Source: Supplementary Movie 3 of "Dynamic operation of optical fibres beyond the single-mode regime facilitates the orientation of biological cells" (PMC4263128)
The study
The authors use a spatial light modulator to send chosen light patterns through a few-mode optical fibre, and test the emitted beams in a dual-beam laser trap built into a lab-on-chip system. Test objects are single live cells in suspension.

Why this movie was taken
It is the test with a human red blood cell, chosen for its strongly anisotropic shape and minimal internal structure. Blood from a healthy donor was diluted in isotonic phosphate-buffered saline with EDTA. The cell is held between two facing fibres, to the left and right outside the field of view. One emits a near-Gaussian beam; the other emits a two-lobed (LP11) beam whose lobe orientation is turned about the laser axis during the movie. That axis is perpendicular to the imaging axis. Trapping wavelength 1,072 nm. Single greyscale panel; no fluorescent marker is described. Scale bar 20 µm; frame interval not stated.

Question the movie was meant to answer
What, if anything, happens to the position, orientation and outline of the trapped cell while the two-lobed beam is turned?

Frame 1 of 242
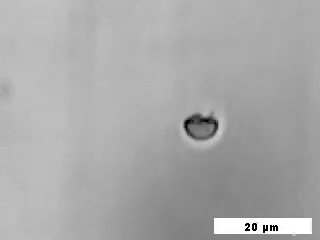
The system is one living human red blood cell, suspended in isotonic saline and held by light. A mature red cell has no nucleus or organelles. It is a concentrated haemoglobin solution inside a fluid lipid bilayer, backed by an elastic spectrin-actin network. Its surplus of membrane over volume allows the usual biconcave disc, about 7–8 µm across and 2 µm thick, and lets it bend easily. Haemoglobin raises the cell's refractive index above that of saline, so light refracted through it draws it toward high intensity, while the two opposed beams balance each other's push along the axis. A two-lobed beam breaks the symmetry around that axis: a flat cell should settle with its broad dimension along the lobes, and turning them tests whether the cell follows, lags or deforms.

At this moment the cell is single and intact, with a sharp, dark refractive boundary. It is about 7 µm wide but only about 5 µm in the other direction, with a rounded lower side and a flattened, indented upper side. This could be a tilted disc or a cup-shaped (stomatocyte-like) cell; one projection cannot separate them, and compression may roughen the upper edge. One frame cannot show whether it is stably trapped or already turning.

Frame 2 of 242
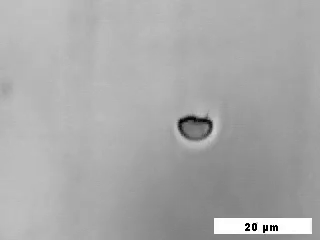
The red cell lies about 1.2 µm nearer the left-hand fibre than one frame earlier, with almost no movement across the laser axis. This fits a dual-beam trap: intensity gradients confine the cell sideways, while along the axis it rests only where the two beams' pushes cancel, so a small power imbalance can carry it some way. The cause here is a guess, since thermal motion or residual flow could also contribute, and with the frame interval unknown a single step could be a quick slide or a gap in the recording. A faint out-of-focus spot elsewhere does not shift, so the camera has not moved; the spot excludes drift of the chamber only if it lies inside it.

The cell keeps its width of about 7 µm and its rounded lower side, so the beams are not visibly stretching it. Its upper margin is now a more continuous dark rim with only a shallow dip, so the deeper notch seen earlier was not a fixed feature. A slight roll or change in focus, or compression, could explain this; rotation with the lobes is not yet shown.

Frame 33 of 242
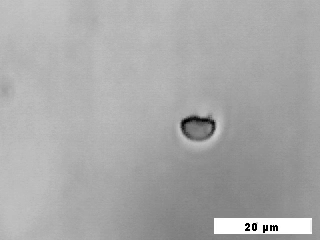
The red cell is held in a nearly fixed orientation while it moves slowly along the laser axis. It creeps about 1 µm toward the right-hand fibre over some 26 frames, then comes part of the way back within a few frames, ending roughly 0.6 µm from where it began, with almost no movement across the axis. No single step exceeds about 0.25 µm, so the 1.2 µm jump just before was not ordinary wandering and may hide a recording gap or a change of trap setting. A shallow axial balance point, disturbed by thermal motion or small power changes, is a probable cause of the creep.

The cell keeps its 7 by 5 µm outline, and its flattened side continues to face the same way, so neither sustained rotation nor stretching is evident. A low hump rises briefly on the flattened rim near the far end of the creep and sinks as the cell slides back, probably a small rocking of the cell or flexing of its rim. The persistent half-moon form suggests a real tilted-disc or cup shape, while the small nub on its upper rim may be a membrane fold or protrusion. Optical torque is probably holding this pose, but with the lobes invisible and timing unknown, a stationary beam and simply slow rotational diffusion remain possible.

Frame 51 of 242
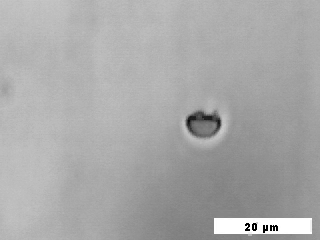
The red cell takes a quick sideways step and probably begins to roll slightly with it. After staying within a few tenths of a micrometre across the laser axis, it shifts about 0.6 µm toward its flattened side within three or four frames, then holds the new line. Both its flattened rim and its opposite, rounded margin move, so this is a displacement of the whole cell, with at most a slight shallowing of the main body. A sudden new resting line is what a change in the lobed light pattern could produce, although the lobe angle is not visible and brief flow is possible.

Two features on the flattened side come into profile as this happens: a low hump becomes a distinct rounded knob about 1 µm across during the step, and the small nub becomes a clearer point. These could be rim folds or surface projections turning into view if optical torque tips the cell at the same moment. Bending or growth of the membrane, or a change in focus, could look similar. The cell also drifts about 1.1 µm toward the right-hand fibre, mostly late in the interval, so its axial position remains loosely held. Its width along the axis stays about 7 µm, giving no sign of stretching along the beams.

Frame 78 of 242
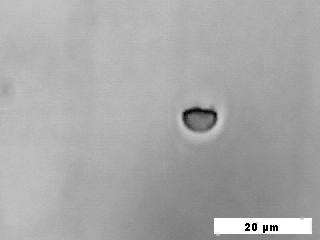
The red cell rocks back toward its earlier pose instead of continuing to roll, and it shifts further across the laser axis. The rounded knob on its flattened side first sinks into a thick, dark rim, partly reappears, then merges with the rim again, while the pointed nub fades to a trace. This reversal makes membrane growth unlikely and gives no sign of sustained rotation; flexing of the rim or a focus change remains possible.

The whole body moves sideways about 1 µm, again toward its flattened side, in two stages: a quick step of about 0.6 µm, a slight return, and a second shift just beginning as the interval ends. The out-of-focus spot stays put. Repeated steps in the same direction, separated by pauses, look more like a trap whose resting line is being changed than like jitter. The knob emerged with the first such step and fades with these, so tilt and position probably change together, as they might if uneven lobes shift and twist the cell at once. Along the axis, it wanders about 0.6 µm toward the right-hand fibre, then about 1.4 µm back.

The cell's width stays near 7 µm, so the beams are not visibly stretching it.

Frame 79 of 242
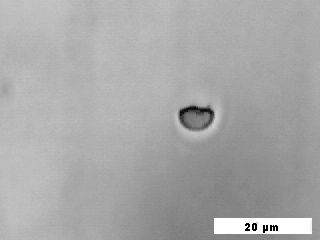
The red cell makes a small rigid-body shift, continuing its return toward the left-hand fibre by about 0.7 µm and moving about 0.3 µm further toward its flattened side. The stationary out-of-focus spot again argues against chamber drift. The cell remains loosely held along the axis, and the small sideways movement extends the earlier shift. A changing light pattern could move the trapping position this way, but one step cannot separate that from thermal jitter.

The cell's thick flattened rim now looks less uniform: it separates into two overlapping dark segments, with a short dark patch just inside the cell. A slight tilt could bring near and far parts of a folded or cup-like rim out of register. Rim flexing, a focus change or compression could do the same. The cell keeps its 7 µm width and rounded opposite side, so no clear roll or stretching accompanies the shift.

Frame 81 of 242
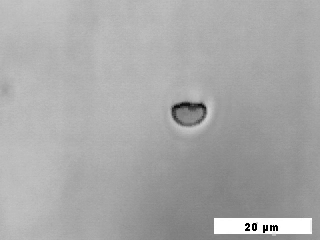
The red cell now moves in one consistent direction rather than jittering about a balance point. It travels about 1.5 µm toward the left-hand fibre and about 1 µm toward its flattened side, in two nearly equal steps that continue the previous one. The still out-of-focus spot again argues against whole-chamber drift. Such a persistent oblique path makes thermal jitter alone less likely. The trap's equilibrium is probably moving as the lobed pattern changes, both sideways and in its axial balance of pushes, although local flow could also carry the cell.

The cell may also be tilting slightly. The last trace of the pointed nub disappears into the rim, while the dark patch inside the flattened edge deepens and a paler gap separates it from the outer rim. A cup or fold seen from a slightly new angle would do this; rim flexing or defocus could too. Its outline remains about 7 by 5 µm, so the cell is carried without visible stretching or a large roll.

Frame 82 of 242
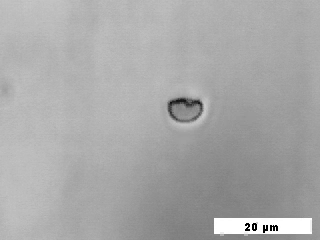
The red cell is still being driven along the same oblique path, and it is probably changing depth as well. In one frame step it moves about 0.8 µm toward the left-hand fibre and about 0.8 µm toward its flattened side, while the out-of-focus spot stays put. At this size viscous drag stops a cell almost at once when the force ends, so steady travel needs a continuing force or a moving fluid. The axial step matches the recent ones, but the sideways step is larger, so the sideways pull may be growing. A lobed pattern shifting ahead of the cell could do this; local flow is not excluded.

The whole cell has been paling over these last steps: its interior lightens, its rounded margin thins and the bright halo beside that margin weakens. A change shared by every part of the cell fits movement through the focal plane better than local bending, as expected if a turning lobe carries the cell around the axis. The fold inside the flattened rim becomes sharper, with a small hooked inner edge and a fainter stretch of outer rim above it. Better focus probably contributes to this, along with a slight further tilt of a cup or crease. The 7 by 5 µm outline persists, so no stretching or large roll is evident.

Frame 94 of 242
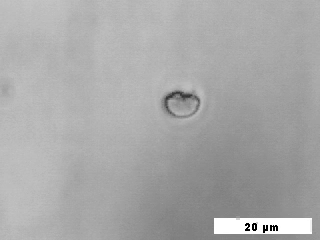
The red cell stops travelling and settles at a new resting place. It goes about 0.5 µm further toward the left-hand fibre and about 1 µm toward its flattened side, nearly all in the first three frames, then stays within a few tenths of a micrometre. This fits a trap whose balance point has moved and been reached; my reading that the sideways pull was growing does not hold up. Steady flow is less likely, though a brief flow pulse is possible.

The cell's paling runs through this last stretch of travel and ends as it stops: the rounded margin is thin, its bright halo has faded and the interior is light, and these then hardly change. Sideways movement and change of depth therefore probably belong to one displacement of the trapped cell.

Once parked, the cell slowly changes its presented face. The fold on its flattened side keeps a notch, then late on the rim nearer the left-hand fibre rises into a hump while a faint nub emerges on the opposite shoulder. Probably the cell is beginning to roll or tilt, bringing different parts of a folded rim into profile; flexing could contribute. Its width reads about 0.3 µm larger than before the paling, which a focus change can explain, and the slightly deeper outline comes mainly from the hump, so stretching along the beams is not evident.

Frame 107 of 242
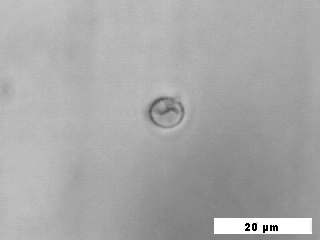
The red cell now rolls clearly about the laser axis, the strongest sign so far that optical torque is turning it. Its flattened edge separates into an outer arc and a wavy line that moves inward across the cell. The outline deepens from about 5.5 to 6.5 µm while its width along the axis stays near 7 µm. A cup or folded disc turning its mouth toward the viewer would do this. Membrane flexing may contribute, but stretching along the beams would lengthen that width, and it does not. The roll comes early, then pauses with the wavy fold near mid-cell, so the cell may have reached a new aligned pose, although the lobe angle is unseen.

The cell also travels steadily, about 3 µm toward the left-hand fibre, then late on shifts over 1 µm away from its formerly flattened side, with little change of outline. The resting place I described was therefore only temporary. Because the late shift occurs with little further roll, the trap probably moves and turns the cell partly independently; flow remains possible.

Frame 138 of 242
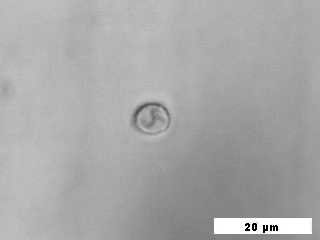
The red cell keeps rolling slowly about the laser axis, so the aligned pose I suggested earlier was at most a pause. Its wavy fold, which lay nearly along the axis, gains a branch to the formerly flattened rim, then becomes a steep hook with a side arm, its lower end shifted toward the rounded margin. The notch in that rim closes into a smooth, continuous edge late on. A folded or cup-shaped face turning toward the viewer would do this, because roll lifts foreshortening across the axis while leaving lengths along it unchanged. The outline changes little, remaining slightly over 7 µm by about 6.5–7 µm, so stretching is not evident. Optical torque probably drives the roll; fold bending or refocusing could contribute.

The cell also moves about 3 µm toward the left-hand fibre, mostly early, nearly stopping at the end, and about 1.3 µm away from its formerly flattened side. The trap's balance point probably shifts while the cell turns, though flow remains possible.

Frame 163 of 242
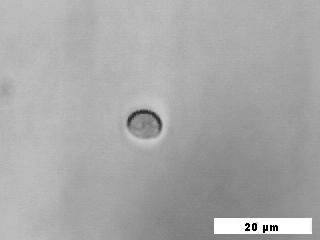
The red cell's roll slows but keeps going the same way, then the cell jumps to a new position, probably in depth as well as sideways. For most of the interval the hooked fold and its side arm keep nearly the same layout, yet the strip of cell between the hook and the rounded margin narrows from nearly 2 to about 1.2 µm. Meanwhile the outline becomes gradually shallower, from almost 7 to about 6 µm, and the rim on the formerly flattened side thickens and darkens into a dome. A folded mouth turning on past the viewer toward the opposite margin would do all three. The cell drifts about 1.2 µm toward the left-hand fibre.

Late on, within about four frames, it shifts nearly 1 µm further from that thickened rim. Together with this shift, its fold almost vanishes, its interior darkens and a bright halo strengthens along the opposite margin, partly reversing the paling seen when the cell was first carried obliquely. Such an abrupt, whole-cell change fits movement through the focal plane better than membrane unfolding. A turning off-axis lobe could carry the cell both sideways and in depth, though an abrupt roll or refocusing may contribute. The cell keeps strong contrast, so it has not lysed and lost its haemoglobin. Its width reads about 7 µm at the end, giving no sign of stretching along the beams.

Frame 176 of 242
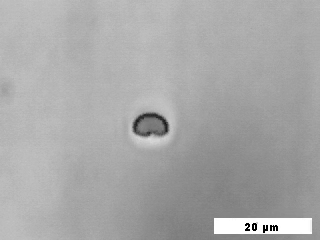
The red cell completes what looks like about half a turn about the laser axis. Its wavy fold darkens and moves steadily to the margin opposite the originally flattened side, while the pale strip of cell beyond it narrows and disappears. The fold then forms a notched edge, and the once-flattened side is a smooth, thick-rimmed dome: the starting profile, flipped across the axis.

Depth across the axis falls from about 6 to 5 µm while width stays near 7 µm, as expected when a cup-shaped cell rolls from a face-on to a side-on view. The fold's continuous crossing favours whole-cell rotation over the cup inverting, and stretching is not evident. Optical torque from the turning lobes is probably the driver, though their angle is unseen.

The cell also shifts about 1.3 µm toward the right-hand fibre, mostly after the fold reaches the edge, so axial position varies partly independently of roll. Its interior darkens again in these last frames, so it probably also continues to change depth.

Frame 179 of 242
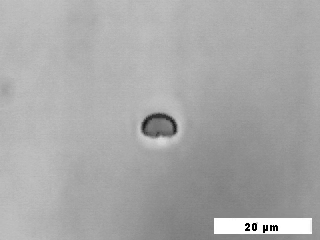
The red cell holds its flipped side-on pose while sliding about 1.7 µm toward the right-hand fibre, extending its earlier return. The steps shrink from roughly 1 µm to 0.4 and then 0.35 µm, with almost no movement across the axis and the out-of-focus spot fixed. Slowing like this is what an overdamped cell would show when relaxing toward a new axial balance point. Rolling probably changed how the cell refracts and scatters each beam, shifting that point, but a power change or a dying flow pulse could do the same, and three steps do not prove it has arrived.

The notched margin fades and its notch shallows slightly, leaving a small dark crease just inside, while the rim at the crown of the dome thickens a little. This probably reflects a slight further roll or tilt of the folded mouth, though a small change in depth is possible. The 7 by 5 µm outline persists, so the cell travels without visible stretching.

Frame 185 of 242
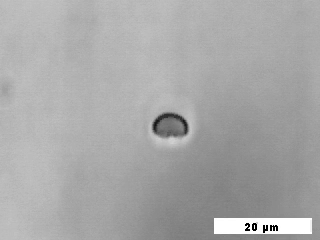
The red cell keeps travelling toward the right-hand fibre, about 2.3 µm in uneven steps of roughly 0.2–0.6 µm, with almost no movement across the laser axis and the out-of-focus spot still fixed. The steps no longer shrink, and the last is among the largest. This weakens my earlier reading of a simple relaxation toward a fixed axial balance point. More likely the balance point itself is moving as the lobed beam or the cell's pose changes, although slow axial flow could carry the cell the same way.

The cell largely holds its flipped, side-on pose, so no further large roll accompanies this travel. The sharp crease at its folded margin softens into faint paired marks, and the dome's rim becomes more even in thickness. A slight roll or tilt of the folded mouth would do this, though a small depth change could too. Its outline stays near 7 by 5 µm, so the beams are not visibly stretching it.

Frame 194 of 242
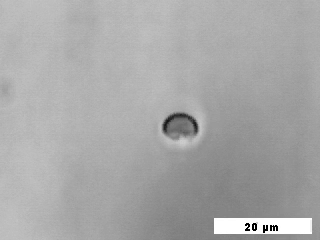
The red cell probably continues a slight roll or tilt of its folded mouth while holding its flipped, side-on pose. The folded margin, nearly even before, gradually becomes lopsided: a pale rounded lobe emerges on the half nearer the left-hand fibre, beside a deepening notch, while the smooth thick-rimmed dome opposite barely changes. A lobe of a cup's rim turning into profile would look like this, much like the knob seen before the half turn, although I can't tell whether it is the same feature. Local rim flexing or a small depth change remains possible.

The cell still travels toward the right-hand fibre, about 2 µm with almost no movement across the axis and no reversal. Its average pace is lower than just before, but steps remain uneven, so it has not clearly reached an axial balance point. A slowly moving balance point still fits, as does weak axial flow. Its width stays near 7 µm, so no stretching along the beams is evident.

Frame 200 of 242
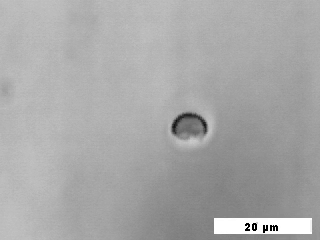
The red cell keeps its flipped, side-on pose while the folded mouth probably tilts or rolls a little further. The pale lobe nearer the left-hand fibre persists but becomes less prominent as the notch beside it grows shallower, and a small point emerges on the shoulder nearer the right-hand fibre. Before the half turn, a hump and a nub lay in this same order along the laser axis. Rotation about that axis would preserve the order, so these may be the same rim features, though rim flexing or a small depth change could also alter the margin. The dome opposite keeps its form and the width stays near 7 µm, giving no sign of stretching.

The cell also travels about 1.8 µm toward the right-hand fibre with almost no movement across the axis. Its steps shrink to about 0.15 µm, then grow to over 0.6 µm. This renewed acceleration again argues against settling at a fixed balance point. A shifting balance of the two beams' pushes is probable, but variable axial flow remains possible.

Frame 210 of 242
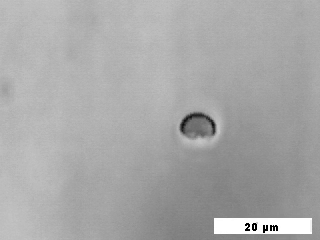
The red cell slows along the laser axis while holding its flipped, side-on pose, so no large roll accompanies this part of the trip. It moves about 1.8 µm further toward the right-hand fibre, with almost no movement across the axis, and its average pace falls from roughly 0.3 µm per frame to about 0.1 µm. The acceleration I noted last time was therefore brief. The cell may be nearing an axial balance point, but earlier slowdowns were followed by renewed travel, and fading axial flow would look similar.

The folded mouth becomes more even: the pale lobe nearer the left-hand fibre stays recognisable for most of the interval, then flattens late, leaving a small notch near the middle, and the point on the opposite shoulder becomes less distinct. A slight roll or tilt taking these rim features out of profile is probable; rim flexing or a small depth change remains possible. The outline stays near 7 by 5 µm, so the beams are not visibly stretching the cell.

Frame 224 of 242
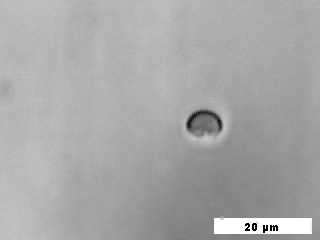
The red cell's motion changes direction: travel along the laser axis gives way to a sideways shift, the first clear one since the half turn. The cell first moves about 1.4 µm toward the right-hand fibre with no sideways motion. Axial travel then almost stops, and the cell shifts about 0.6 µm toward its domed side while the out-of-focus spot stays put. A purely axial flow could not do this. The sideways balance point is probably moving as the lobes turn, although a change in flow direction or jitter remains possible. This is the same side of the axis that the cell moved toward before its half turn, but the lobe angle is unseen.

The pale lobe on the folded mouth returns early and stays recognisable, so the flattening I noted last time was brief. Slight rocking of the rim, flexing or focus changes could explain it. The dome persists and the outline stays near 7 by 5 µm, so neither a large roll nor stretching accompanies the shift.

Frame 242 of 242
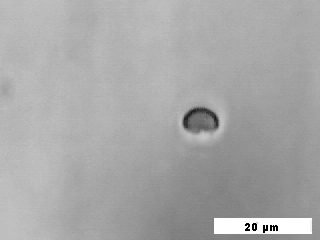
The red cell repeats the pattern of stepped sideways shifts and axial reversal that it showed before its half turn. It moves about 0.9 µm toward the right-hand fibre, pauses, shifts roughly 0.7 µm toward its domed side within about five frames, then travels about 1.5 µm toward the left-hand fibre along the axis, with almost no further sideways movement. Before the half turn it took two similar quick steps toward the same side of the axis and then turned back toward the left-hand fibre; those steps came about 172–176 frames before the present pair. A two-lobed intensity pattern repeats every half turn, so a trap whose balance point follows the lobes would send even the flipped cell along the same route. This strengthens the case for moving lobes over flow, and hints that about 174 frames correspond to half a turn of the lobes. The lobe angle is unseen, though, and one partial repeat is not proof.

The pale lobe and opposite point on the folded mouth persist, then flatten late as the outline becomes slightly shallower. A small roll or tilt probably causes this; rim flexing or a depth change remains possible. Width stays near 7 µm.

The movie ends without a second large roll: the cell has probably been turned about half a revolution, without visible stretching along the beams.

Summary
A mature red cell is a haemoglobin solution inside a bilayer and elastic spectrin network. Because haemoglobin raises its refractive index, light can hold and turn it. In ray-optics modelling, one round beam leaves a red cell free to turn about the beam, whereas two offset beams hold it at a set angle (PMC9867239). A two-lobed beam should likewise favour particular orientations, so turning the lobes should drag a flattened or cup-shaped cell round.

The frame interval is unknown, so I give frame numbers. Over frames 1–78 the cell kept a side-on, half-moon profile, rocking slightly and taking quick sideways steps of about 0.6 µm near frames 45 and 60. Over frames 78–85 it moved obliquely, toward its flattened side and the left-hand fibre, and paled as a whole, probably changing depth. Around frames 94–104 it began a clear roll, and by frame 138 its folded face was turned toward or away from the viewer. By frame 176 the fold had crossed to the opposite margin, leaving the starting profile flipped. It then kept this pose while moving back toward the right-hand fibre, ending near its original axial position. Optical torque is the probable driver.

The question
The movie answers this partly. Orientation changes clearly: the cell rolls about half a turn around the laser axis, side-on in frame 1, near face-on in frame 138 and flipped in frame 185. The turn is uneven: nearly all of it falls between frames 94 and 176, with long side-on holds before and after. Position also changes, over about 13 µm along the axis, about 5 µm across it and probably in depth.

The outline deepens from about 5 to 6.5–7 µm and returns to 5 µm, while axial width stays at 6.9–7.4 µm. Projection of a rolling cell explains the depth change. The small width change goes mostly with the changes in contrast, so focus can explain it; no axial stretching is evident, but small rim flexing cannot be excluded. The lobe angle is never visible, so the movie alone cannot show that the cell follows the lobes, by what lag, or that flow contributes nothing.

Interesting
The cell looks like a folded cup rather than a biconcave disc (frames 1, 138, 185). This could reflect membrane area or cytoskeletal state, the medium, or light-induced bending or heating. I am fairly confident of the cup, not its cause. Compare untrapped and trapped cells at several laser powers, using three-dimensional phase imaging.

The rim's hump and nub seem to recur in the same axial order after the half turn (frames 94 and 200). The membrane skeleton may hold these folds in place while the whole cell rotates, rather than the membrane circulating around its contents. I am moderately unsure, because flexing or focus could mimic them. A bead bound to the membrane would show whether surface and body turn together.

The sideways steps and axial reversal of frames 43–72 recur about 174 frames later (frames 220–242), although the cell is now flipped. This suggests that unequal or off-centre lobes reset the trap's balance point each half turn. Confidence is moderate, since the repeat is partial. The long trip toward the left-hand fibre starts while the cell is still side-on (frame 78), so orientation alone does not explain it; power drift or flow could add. In the companion movie a spherical white cell turns forward and back while its centre stays within about a tenth of its diameter, so lobe turning need not move every cell this far. Log the lobe angle and both powers frame by frame, with tracer beads nearby.

